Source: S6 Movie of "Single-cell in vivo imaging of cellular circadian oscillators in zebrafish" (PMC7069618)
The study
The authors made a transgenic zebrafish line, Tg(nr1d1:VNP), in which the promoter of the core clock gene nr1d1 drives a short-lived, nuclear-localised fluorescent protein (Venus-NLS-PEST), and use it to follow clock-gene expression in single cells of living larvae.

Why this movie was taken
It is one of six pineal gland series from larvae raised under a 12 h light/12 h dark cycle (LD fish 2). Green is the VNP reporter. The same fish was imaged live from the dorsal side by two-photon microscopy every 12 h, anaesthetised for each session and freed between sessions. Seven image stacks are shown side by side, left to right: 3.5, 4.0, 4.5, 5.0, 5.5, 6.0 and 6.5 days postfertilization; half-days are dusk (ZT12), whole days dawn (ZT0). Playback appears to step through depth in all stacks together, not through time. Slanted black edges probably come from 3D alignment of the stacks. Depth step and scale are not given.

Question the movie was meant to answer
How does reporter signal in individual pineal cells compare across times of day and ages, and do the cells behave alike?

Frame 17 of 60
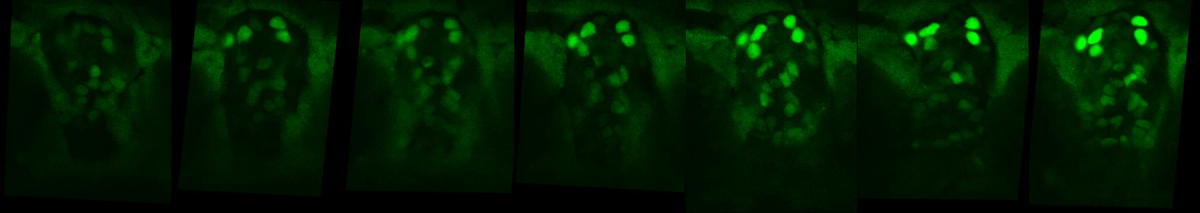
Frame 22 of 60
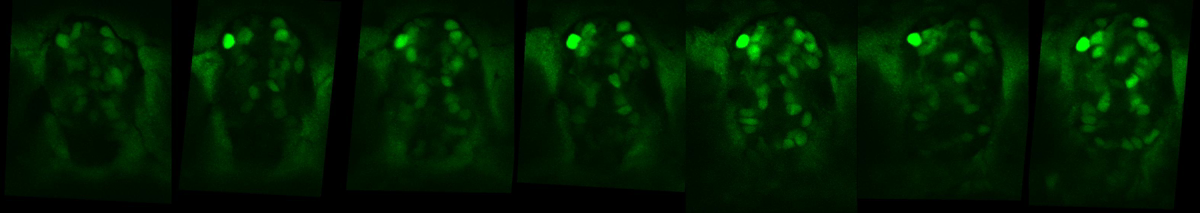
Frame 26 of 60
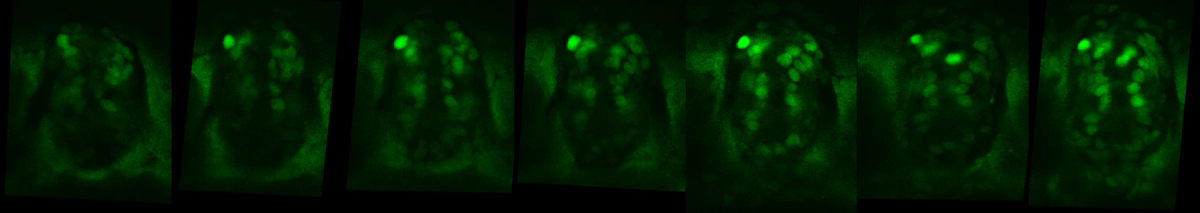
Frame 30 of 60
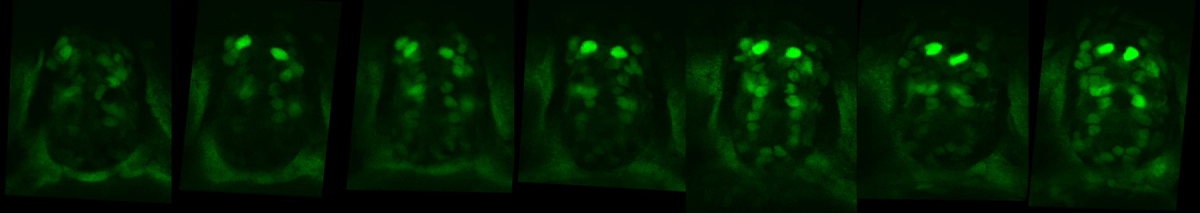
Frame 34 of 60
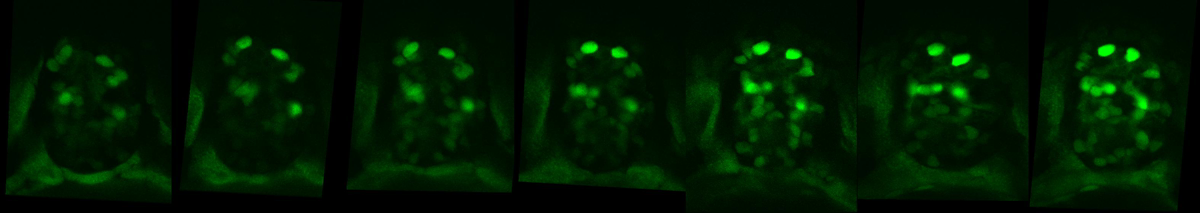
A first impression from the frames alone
The dawn fall in VNP is confined to the weaker pineal cells; intense cells in the same stack stay bright. At 6.0 days most row, arc and midline nuclei are dim while the flanking, mid-gland and third-pair nuclei in the same planes remain intense, and at both neighbouring dusks the weaker nuclei are bright again. The notes' sharpest-plane comparison puts the weaker cells at about 0.6 of their 5.5-day level. Uniform dimming of the stack would have lowered unsaturated surrounding tissue too, and the notes found that it did not fall. Inference: pineal cells may differ in clock phase, in rhythm amplitude or in a constant, clock-independent drive on the promoter. Saturation of the intense cells means that a hidden rhythm in them is not excluded.

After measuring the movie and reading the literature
Brightest pineal cells barely dim at dawn
In one fish 12 of 13 tracked weaker pineal nuclei, but none of 6 intense ones, lost clock-reporter glow at dawn of day 6; the intense ones are mostly clipped in the movie, and the paper already plots high, flat rod-like cells beside dipping others.

The pineal gland of this larva holds a few intensely fluorescent nuclei among many weaker ones. At dawn of day 6, 12 of 13 tracked weaker nuclei but 0 of 6 intense ones are dimmer than the neighbouring dusks predict, as the frames also show. Weaker nuclei drop to about 0.54 of their 5.5-day level and recover 1.5- to 1.9-fold. Fixed regions of surrounding tissue do not fall. A looser tissue mask gave 0.85, but it is biased low. The selective dimming is real in the pixels of one fish.

'Confined' is the weak word. Four of the six intense nuclei are clipped at both ages. When I clipped 27 falling weak nuclei artificially, their peaks also looked flat, ratio 1.00, so the ceiling can produce the effect. Among unclipped cells the brighter ones do not fall less, and the only unclipped bright cell fell to 0.55. The unsaturated skirts suggest a smaller fall in intense cells, median 0.90 against 0.66, but p is 0.15; it reaches 0.008 only after I removed four matches at the gland edge, a choice made after the fact. The best reading is a proportionally smaller fall, exaggerated by the ceiling; an equal fall hidden by clipping remains a serious rival.

Repetition is poor. The movie labelled LD fish 1 is identical to this one in all 60 frames, so it adds nothing, and one file or label is probably wrong. Of two independent light-dark fish, one is suggestive and one does not show it; a dark-raised fish has no dawn fall. In hourly images with almost no clipping, relative change is equal across brightness classes, though drift confounds it.

The source paper already has the biology. It describes cells with fast-rising baselines and cells with stronger oscillation, plots rod-like cells on a high plateau beside dipping non-rod cells, and reports lower relative amplitude without a phase difference in high-baseline cells. Its bright cluster still falls by the end of the night, which argues against constant, clock-independent drive in most bright cells. A reviewer raised saturation and the authors replied that no cells saturated in this imaging. The clipped movie does not disprove that, since raw stacks were unavailable, but it cannot show that bright cells do not cycle.

Cell identity, phase and mechanism were not tested here; rod-like identity is inference. The result is ordinary, with cautions about clipping and a duplicated supplementary movie.

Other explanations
1. Clipping alone; all cells fall by the same fraction. About 25%. For: artificial clipping of 27 falling nuclei reproduces the flat peak (1.00); the one unclipped bright cell fell to 0.55; S3, nearly unclipped, has relative amplitude 0.22-0.26 in all brightness quintiles, Spearman -0.02, p=0.81, though its signal mostly rises, so rhythm and drift are not separable. Against: 5 of 6 intense skirts fall by less than 15%.
2. Fully clock-independent drive in the intense cells. About 5%. For: a few flat high traces in Fig 4c. Against: Fig 4f bright cluster falls.
3. Different clock phase. About 3%. Against: paper reports phases near ZT12, R=0.86, no difference between clusters. Two samples a day cannot test it here.
4. Depth, tilt or laser change. About 2%. Against: cells interleave in the same planes; fixed tissue regions do not fall.
5. Bleaching. Very unlikely: weak cells recover 1.5-1.85-fold by 6.5 d.

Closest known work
PMC7069618 (opened; the source): same reporter and gland, same contrast of high-baseline, low-relative-amplitude cells with oscillating weaker cells, tied to rod-like identity. It claims lower amplitude, not absence, and states no saturation. What is left as new: no biology, only the clipping and the S5/S6 duplication.
PMC4978467 (opened at passages), cited by the authors for mean against amplitude: mouse-liver genes, not cells; the passages I read stress strong promoters with both high mean and high amplitude, so only loosely related.
PMC7957410 (abstract only): single-cell Nr1d1 mRNA in mouse fibroblasts; not longitudinal.
PMC3004937 (abstract only): Xenopus retinal rod and cone clocks; other organ and readout.

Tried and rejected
Peak or mean ratios for intense cells: rejected, clipped in both stacks. S5 as a replicate: rejected, identical. 
S7 (LD fish 3): at 6.0 the dip is 0.72 (n=5), 0.71 (n=5) and 1.04 in the three brightest, but the one unclipped bright cell gives 0.78 (Spearman -0.15, p=0.65); at 5.0 bright cells dip less, 0.83 (n=4) against 0.51-0.67, Spearman +0.62, p=0.054. 
S8 (LD fish 4, unclipped): 5.5->6.0 cells brightened, 1.13-1.71; dips at 6.0 are 1.48, 0.88, 1.06; at 5.0 they are 0.76, 0.82, 0.84, no brightness trend. 
S19 (DD fish 1): 0.94, 1.27, 1.25 at 6.0. 
S3: drift limits it. 
Automatic matching is imperfect (median residual about 2.5-3 px); 4 of 13 weaker matches lie at or outside the gland edge.

